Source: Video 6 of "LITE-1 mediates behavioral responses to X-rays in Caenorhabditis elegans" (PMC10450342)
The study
The authors expose living C. elegans to X-rays, film their behaviour, and test whether the UV-photoreceptor protein LITE-1 plays a part in any response. They compare wild type worms, photoreceptor mutants and a transgenic strain expressing LITE-1 in muscle.

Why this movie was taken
It is the wild type (N2) half of a swimming comparison with the muscle LITE-1 strain. One adult hermaphrodite swims in a 5 µL drop of M9 buffer on a glass slide without a coverslip. Single view, white LED back light with diffuser, no fluorescent marker. X-rays at 0.74 Gy/s are diffuse and cover the whole field, so the worm cannot leave them. The protocol is 20 s baseline, 20 s X-rays, 20 s after; the exact times of the movie's first and last frames are not stated. The two frames seen show no clock, scale bar or pulse mark. The authors score body bends per 5 s.

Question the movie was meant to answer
Does the swimming of a wild type worm change during or after the X-ray pulse, and if so how?

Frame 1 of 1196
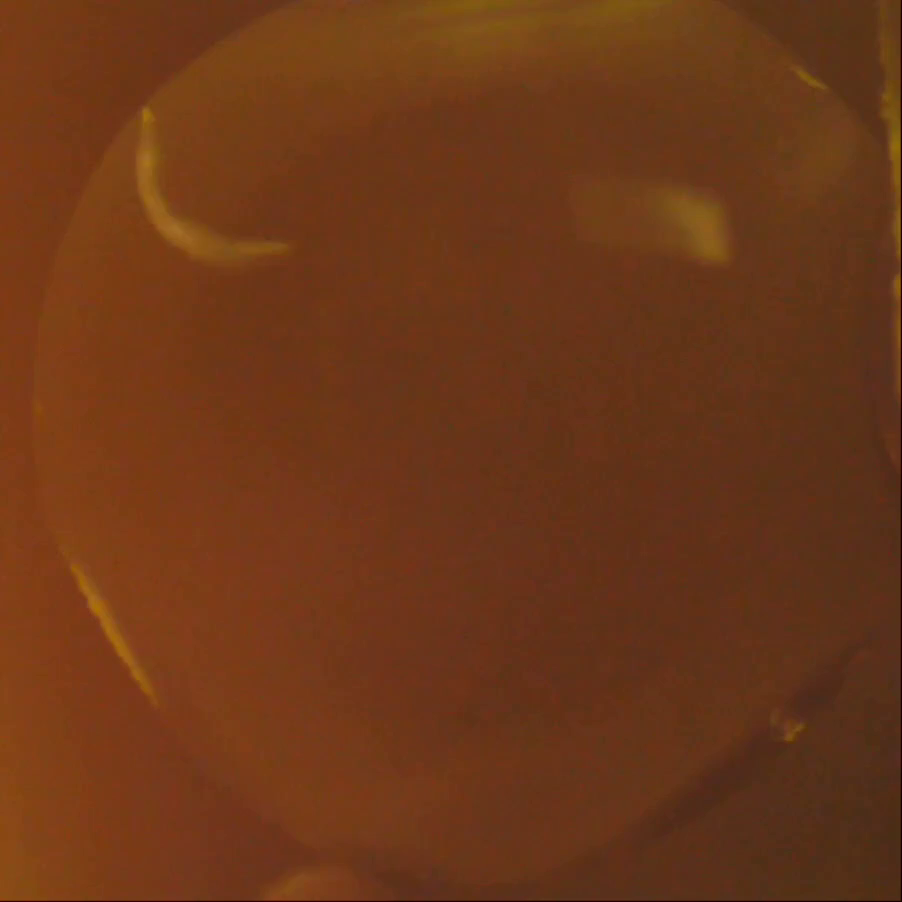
The animal is a single adult hermaphrodite bent into one smooth C near the edge of its drop, the posture expected of a swimming worm, in which nearly the whole body curves to one side before reversing. Work in other assays shows that dorsal and ventral body wall muscles contract in alternation: cholinergic motor neurons excite one side while GABAergic neurons relax the other, and stretch feedback helps carry each bend along the body. In liquid, this typically gives about one and a half to two full bend cycles per second.

The experiment asks whether X-rays alter that rhythm. In other work LITE-1 drives avoidance of UV and blue light through several neurons, with the interneuron AVG a main site and sensory cells such as ASK and ASJ also implicated (PMC12135013). Hydrogen peroxide has been reported both to signal through LITE-1 in tail neurons (PMC9521893) and to suppress the photoresponse (PMC7755287), so if X-rays act through products of water radiolysis, the direction of the effect is not obvious. The 20 s pulse delivers about 15 Gy, and because it fills the field, any response should appear as altered bending rather than escape from the beam.

The evenly curved, unkinked body argues against gross paralysis with a limp or rigid straight posture, but one frame cannot give bend rate or prove active swimming. The tapered ends are not distinct enough to tell head from tail. This is probably baseline, though no pulse mark confirms it.

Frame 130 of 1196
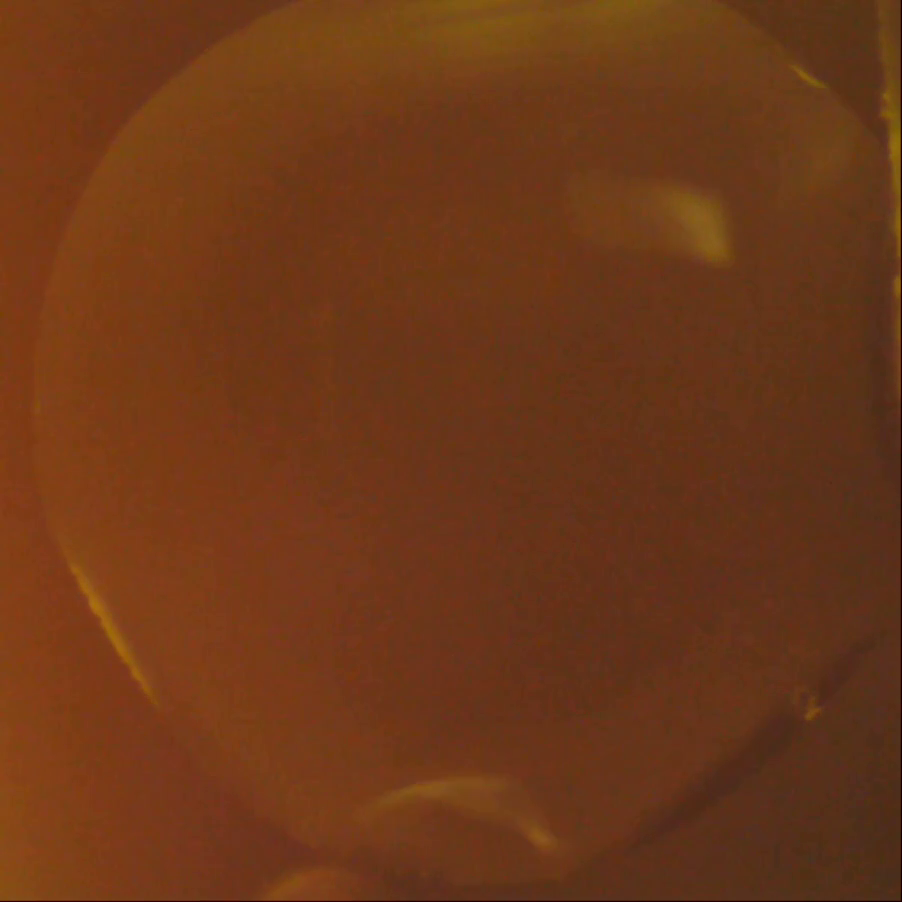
The worm is actively swimming, and it opens with a turn rather than a run. About 1.5 to 2 s in, its leading end coils into a nearly closed loop, the body swings round by well over 90°, and the same end then leads a run of about three body lengths along the rim in roughly 10 s. Bends run from that end toward the other, so it is the head and the worm is swimming forward; the trailing end tapers more finely, as a hermaphrodite's tail does.

Dorsal and ventral body wall muscles alternate at about two full cycles per second in the run, taking the protocol's 20 s as about 200 frames, or roughly 18 to 20 half-bends per 5 s. The body carries a wave about 1.7 body lengths long, so it shows one C or a shallow S depending on stroke phase. A wavelength longer than the body is also what other work reports for swimming in thin fluid (PMC4277086). Blurred, doubled outlines fit strokes this fast.

Rim-following probably reflects confinement by the liquid surface rather than avoidance. No X-ray label is shown, so this is probably baseline.

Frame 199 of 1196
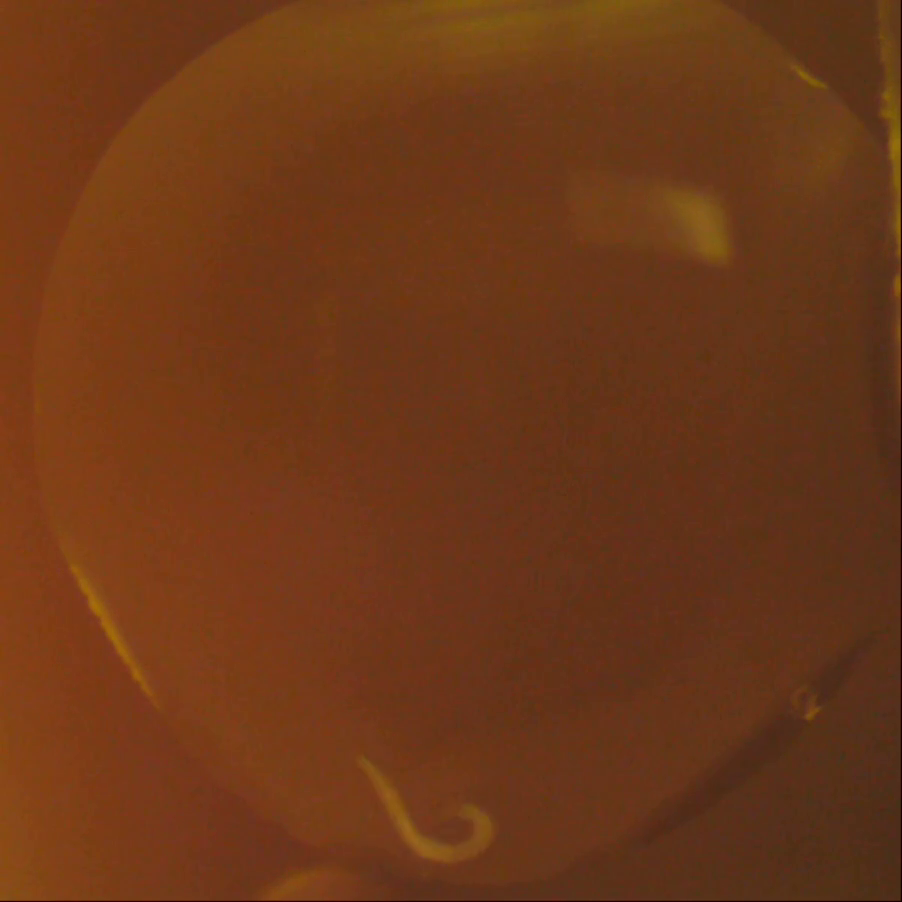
The worm keeps swimming but its run along the rim ends. It first advances about a third of a body length, then its head, pressed against the rim, folds the body into a nearly closed loop (about frame 141) and the body swings out almost straight, tail into the drop. Over the next 5 s or so the head goes on working along the rim while the animal slips back slightly, ending close to where the interval began.

The bends still pass from head to tail through most of this stall, so the small backward slip is probably not sustained backward swimming; the rim blocking forward thrust is a simpler cause. Alternation is slightly slower than in the run, about 14 to 17 half-bends per 5 s, mainly because deep bends are held longer.

At the end the head end hooks tightly while the tail half is nearly straight, the start of a second loop, this time to the opposite side of the body from the one at frame 141. A loop this deep resembles an omega turn, which in crawling worms is a strong, usually ventral, bend led by the head. The bending remains vigorous, with no sign of paralysis, and no X-ray label is shown, so none of this turning needs an X-ray explanation.

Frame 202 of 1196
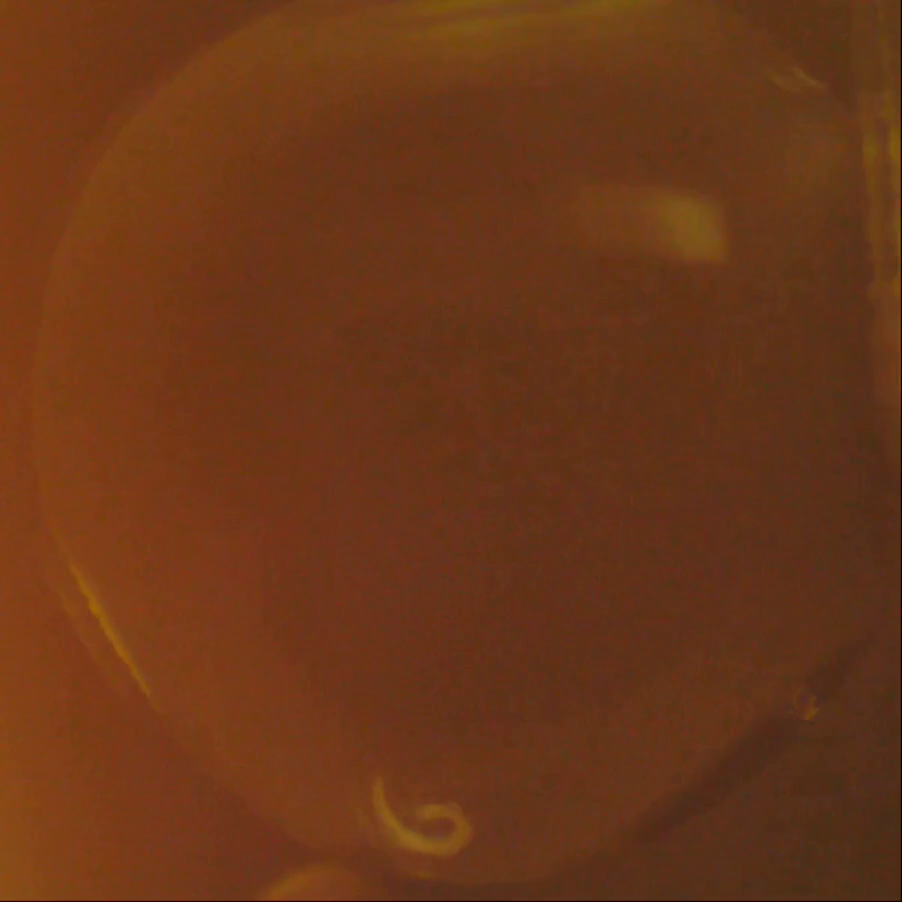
The worm deepens the bend it had already started, over about 0.3 s at roughly 10 frames per second. The hooked half, which is the head end, curls further into a nearly closed loop, and the formerly straight tail half now curves the same way, so the body forms a spiral instead of a hook with a straight shaft. Muscle on the concave side is probably still shortening in the head half while contraction spreads toward the tail, as expected of a bend passing from head to tail. This is one deep turning stroke, with no reversal yet, so it says nothing about bend rate.

The slide and drop shift within these frames, which doubles fixed edges too, so the doubled outlines here do not measure stroke speed. The coil had begun before that shift, so a jolt did not trigger it. No X-ray label is shown.

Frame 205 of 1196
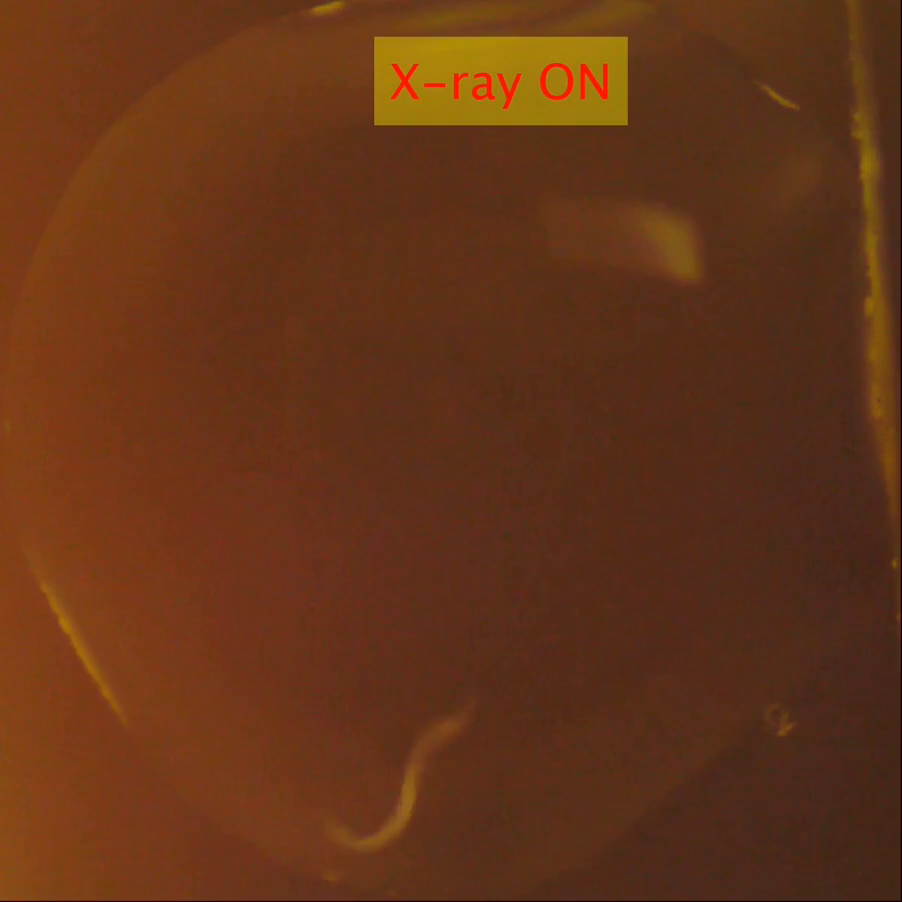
The worm unwinds its tight spiral into a shallow S just as the pulse begins: the X-ray label appears at frame 203, with the loop still closed. The head is already swinging out. By the next frames it has straightened, its tip counterbends slightly, and the strongest curvature lies in the tail half. This supports a bend passing from head to tail, as muscle relaxes behind it and contracts ahead of it.

The stroke began before the label, so its unfolding is not an X-ray response, and there is no immediate paralysis. The drop and slide shift by about 0.15 body length across the onset and the field darkens, but the worm's posture runs on without a break, so this is a jolt rather than a gap in the record. A jolt could itself stimulate touch neurons, though nothing in the stroke shows it did.

The label confirms that everything before it was baseline, which lasted about 200 frames, matching the protocol's 20 s at roughly 10 frames per second.

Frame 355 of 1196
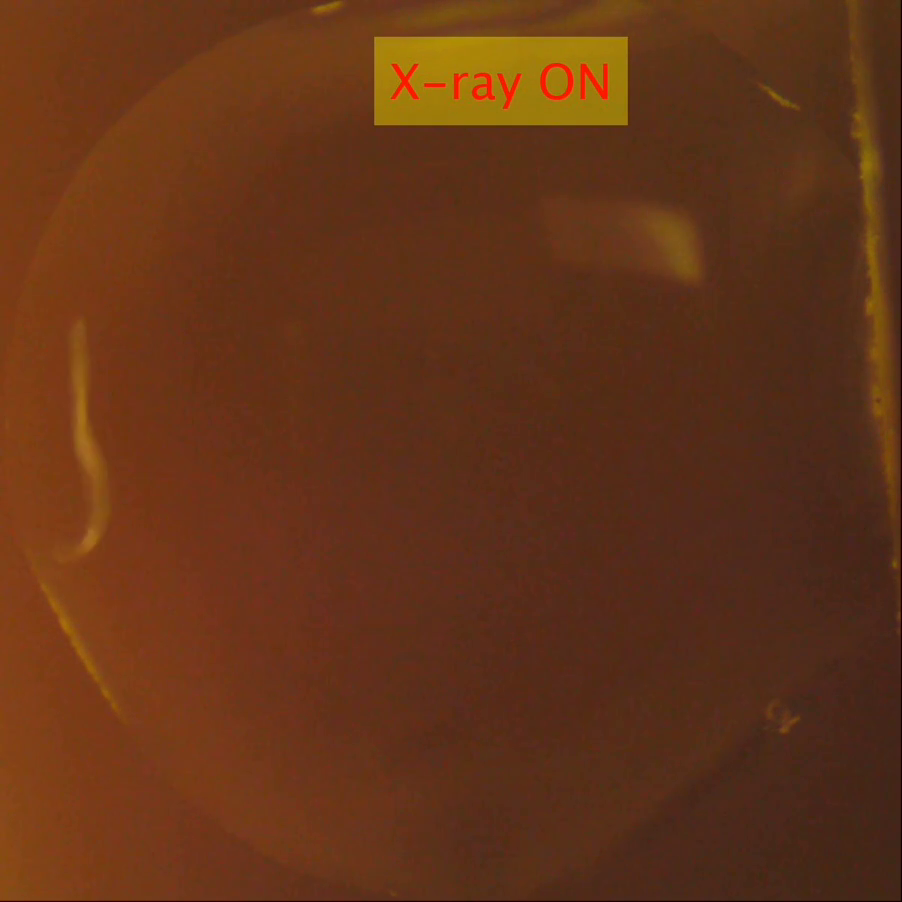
The worm keeps swimming under X-rays at its baseline rhythm, with no paralysis or lasting hypercontraction over about 15 s of pulse. Dorsal and ventral muscles alternate at about 2.0 to 2.15 full cycles per second, 17 to 20 half-bends per 5 s, against 18 to 20 during the baseline run, and each bend still travels from head to tail with a wave about 1.5 to 1.8 body lengths long.

The head that pointed into the drop at onset leads throughout. Progress is slow at first (about a quarter of a body length in 3.5 s) and then quick, about 1.2 body lengths in 5 s up to the rim, just over two body lengths in all. Because bend rate is the same in the slow and fast parts, the change comes from how well strokes are converted to thrust, not from faster muscle. At the rim the head hooks back sharply within about half a second and the body swings round by well over 90°, a head-led turn rather than backing, leaving the worm along the rim.

Ectopic LITE-1 in muscle makes worms contract in blue light in other work (PMC13419714). In the companion muscle LITE-1 movie the worm is stiff and kinked about 10 s into the pulse. Wild type muscle lacks that route, and this worm shows nothing of the kind.

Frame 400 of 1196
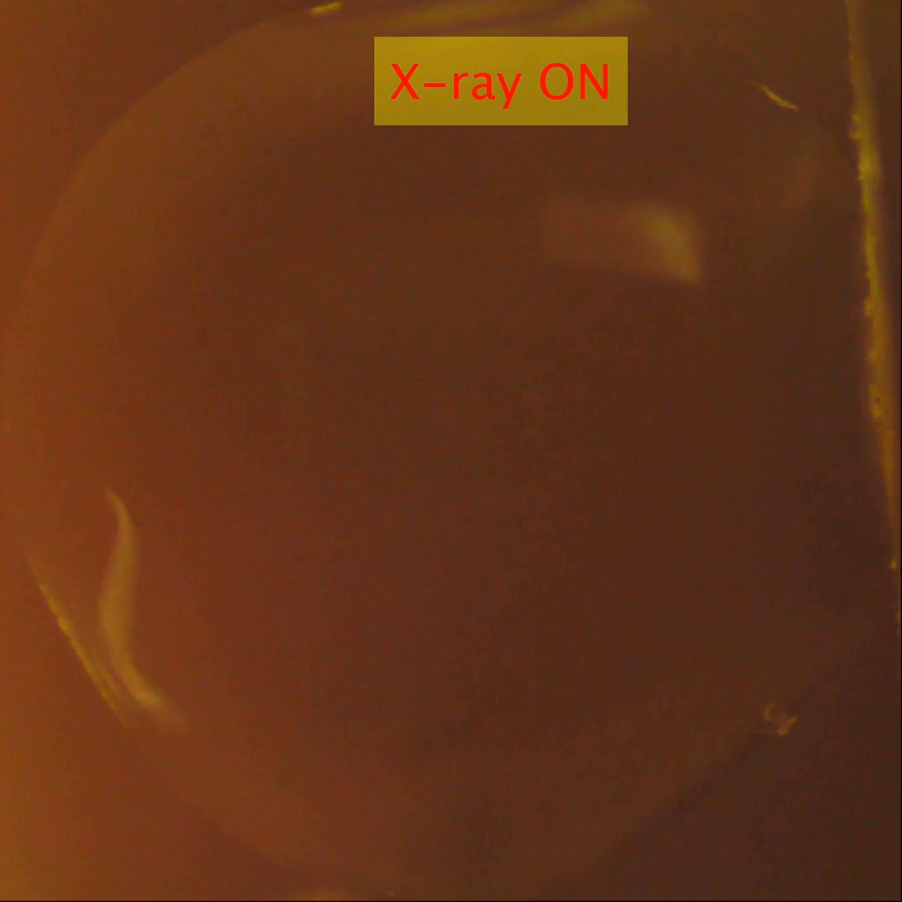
The worm goes on swimming under X-rays, with no sign of its muscles weakening or locking in contraction. The head, at the end nearer the slide edge, swings from a hook toward the rim into a nearly closed loop on the opposite side, holds it for about half a second, then unfolds. This resembles the head-led loops of baseline, and it bends to the same side of the body as the one at pulse onset, so it is probably an omega-like turn and needs no X-ray explanation. Which side is ventral cannot be seen.

Afterwards the head beats against the rim and the worm advances roughly two-thirds of a body length along it, still swimming forward. Dorsal and ventral muscles keep alternating, but only about 12 to 15 half-bends fall in these last 5 s of the pulse, against 14 to 20 in baseline windows and 17 to 20 earlier in the pulse. Holding the loop and pushing deeply biased bends into the rim account for part of this at least, and the stalled baseline stretch at the rim was nearly as slow, so it is not good evidence of an X-ray effect.

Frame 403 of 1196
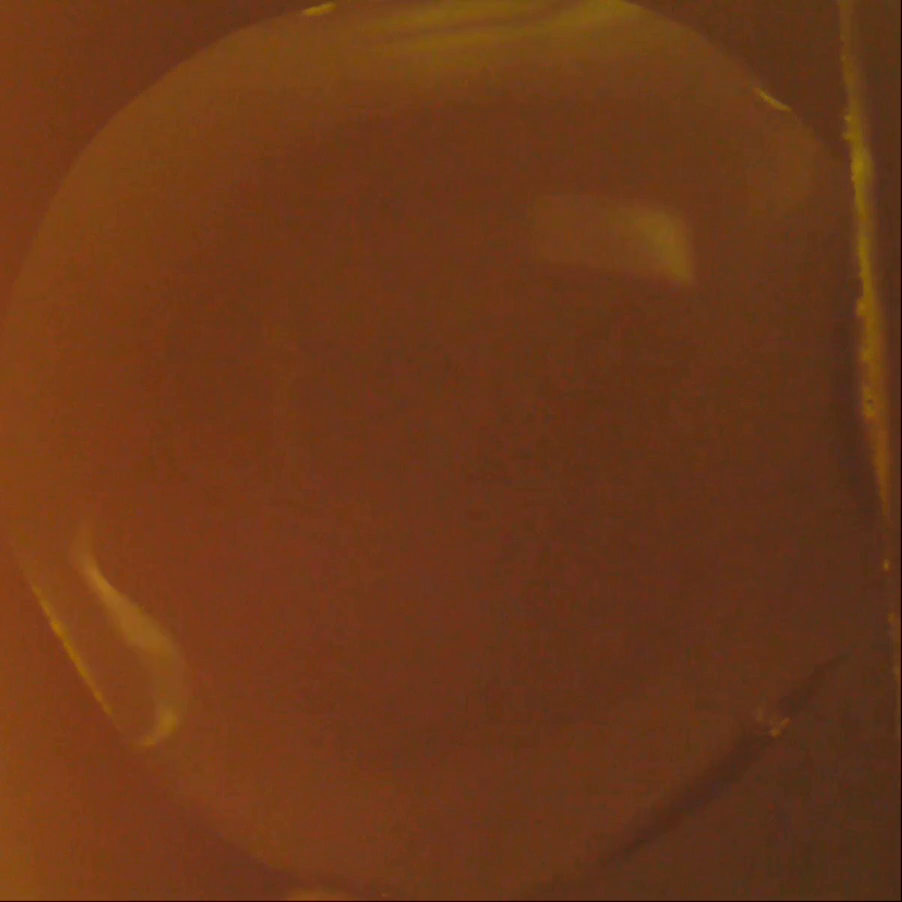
The worm carries its stroke straight through the end of the pulse: the X-ray label is gone by this frame, and the body is neither limp nor locked in contraction. The front half, which bulged toward the rim, now bulges toward the drop's centre, with the head hooked toward the rim. Muscle on the rim-facing side there has therefore taken over the contraction. A shallow bend of the old sign remains nearer the tail, supporting a bend passing from head to tail. One stroke cannot show recovery or a delayed effect.

The drop and slide shift slightly and brighten as the label disappears, mirroring the change at onset, while the worm's position and posture run on without a gap.

Baseline and pulse each last about 200 frames. With the 20 s protocol, that gives about 10 frames per second, so this interval is roughly 0.3 s.

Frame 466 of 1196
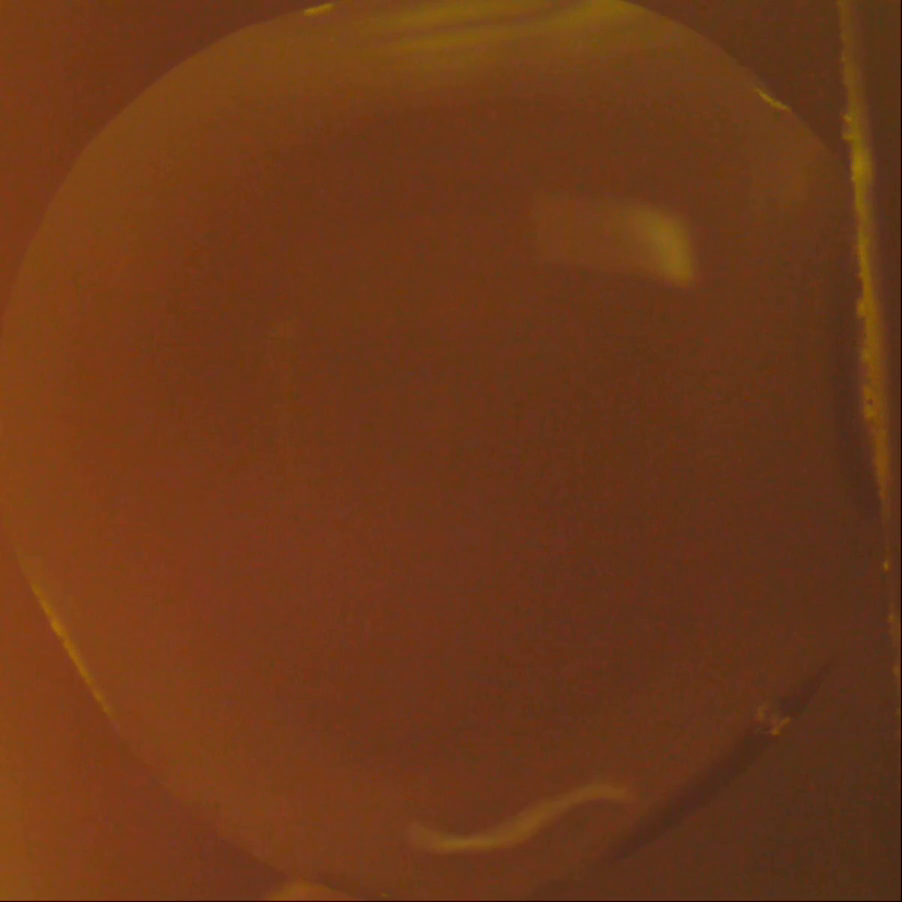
The worm swims on for roughly 6 s after the pulse with no paralysis or lasting contraction, so its motor circuit is still driving coordinated bends. It first moves about half a body length along the rim. About 2.5 s after the pulse its head then curls into a tight spiral, held for about 0.7 s (frames 427 to 433), before it springs open. This omega-like coil closes to the same side as the coils at pulse onset and during the pulse, so one side of the body, probably ventral, is contracting far past an ordinary stroke.

From frame 435 the worm makes one of its fastest runs, about one and a third body lengths in 3 s along the rim, head leading, at about two bend cycles per second. Its wave is again longer than the body, about 1.8 body lengths, so the shallow S seen in some frames is a stroke phase and gives no sign of extra load at the rim.

The first 5 s after the pulse hold only about 11 to 14 half-bends, the lowest so far. Much of that falls in the held coil, and the run that follows is at baseline rhythm, so a delayed X-ray effect is possible but not needed.

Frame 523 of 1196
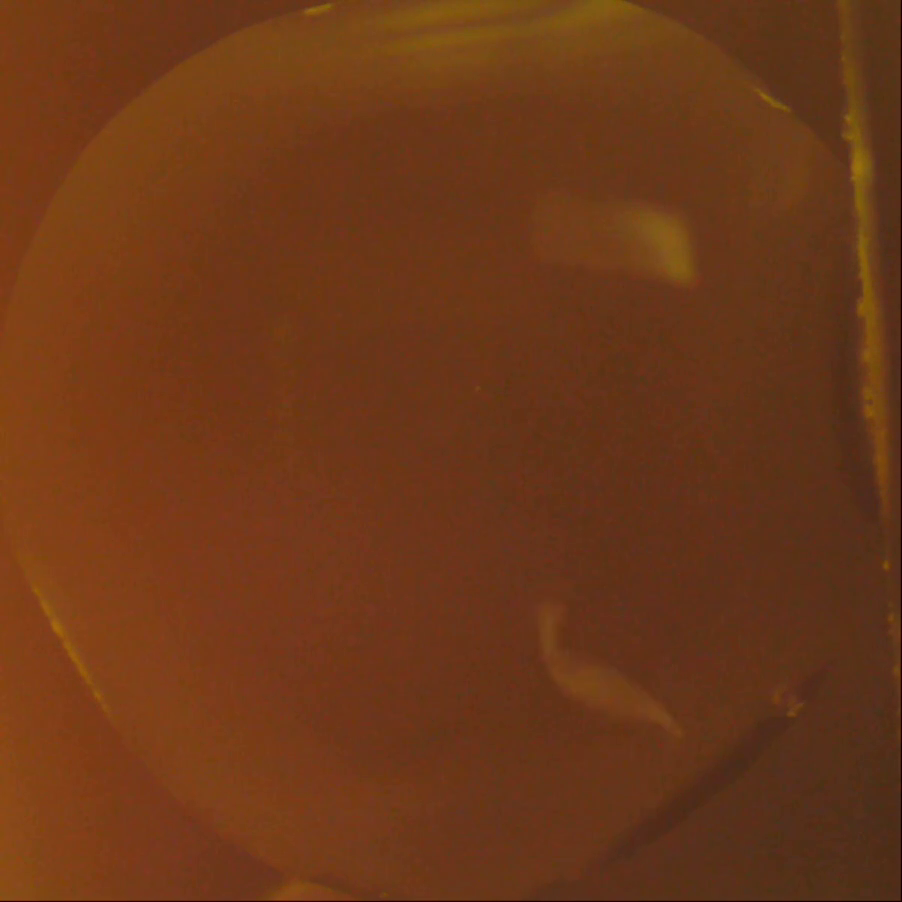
The worm breaks off its run and turns into the drop about 9 to 12 s after the pulse. It first presses its head to the rim and stops advancing. For about 1 to 1.5 s the bends no longer run from head to tail: the tail end hooks first, and the animal slips back about a tenth of a body length, so this is probably a brief bout of backward swimming. The head then coils tightly inward (frames 499 to 501), to the same side as the earlier post-pulse coil, and the body swings round by more than 90° and moves roughly two-thirds of a body length off the rim, swimming forward with the blunt head leading and the finely pointed tail trailing.

Backing followed by an omega-like head coil is the sequence touched worms use to escape in other work (PMC6062986), so rim contact probably prompted it through touch neurons; nothing here reports their activity. Turns just as large occurred in baseline, so a delayed X-ray effect is not needed. Once off the rim the worm beats at about 2.1 cycles per second with head-to-tail waves, its baseline rhythm.

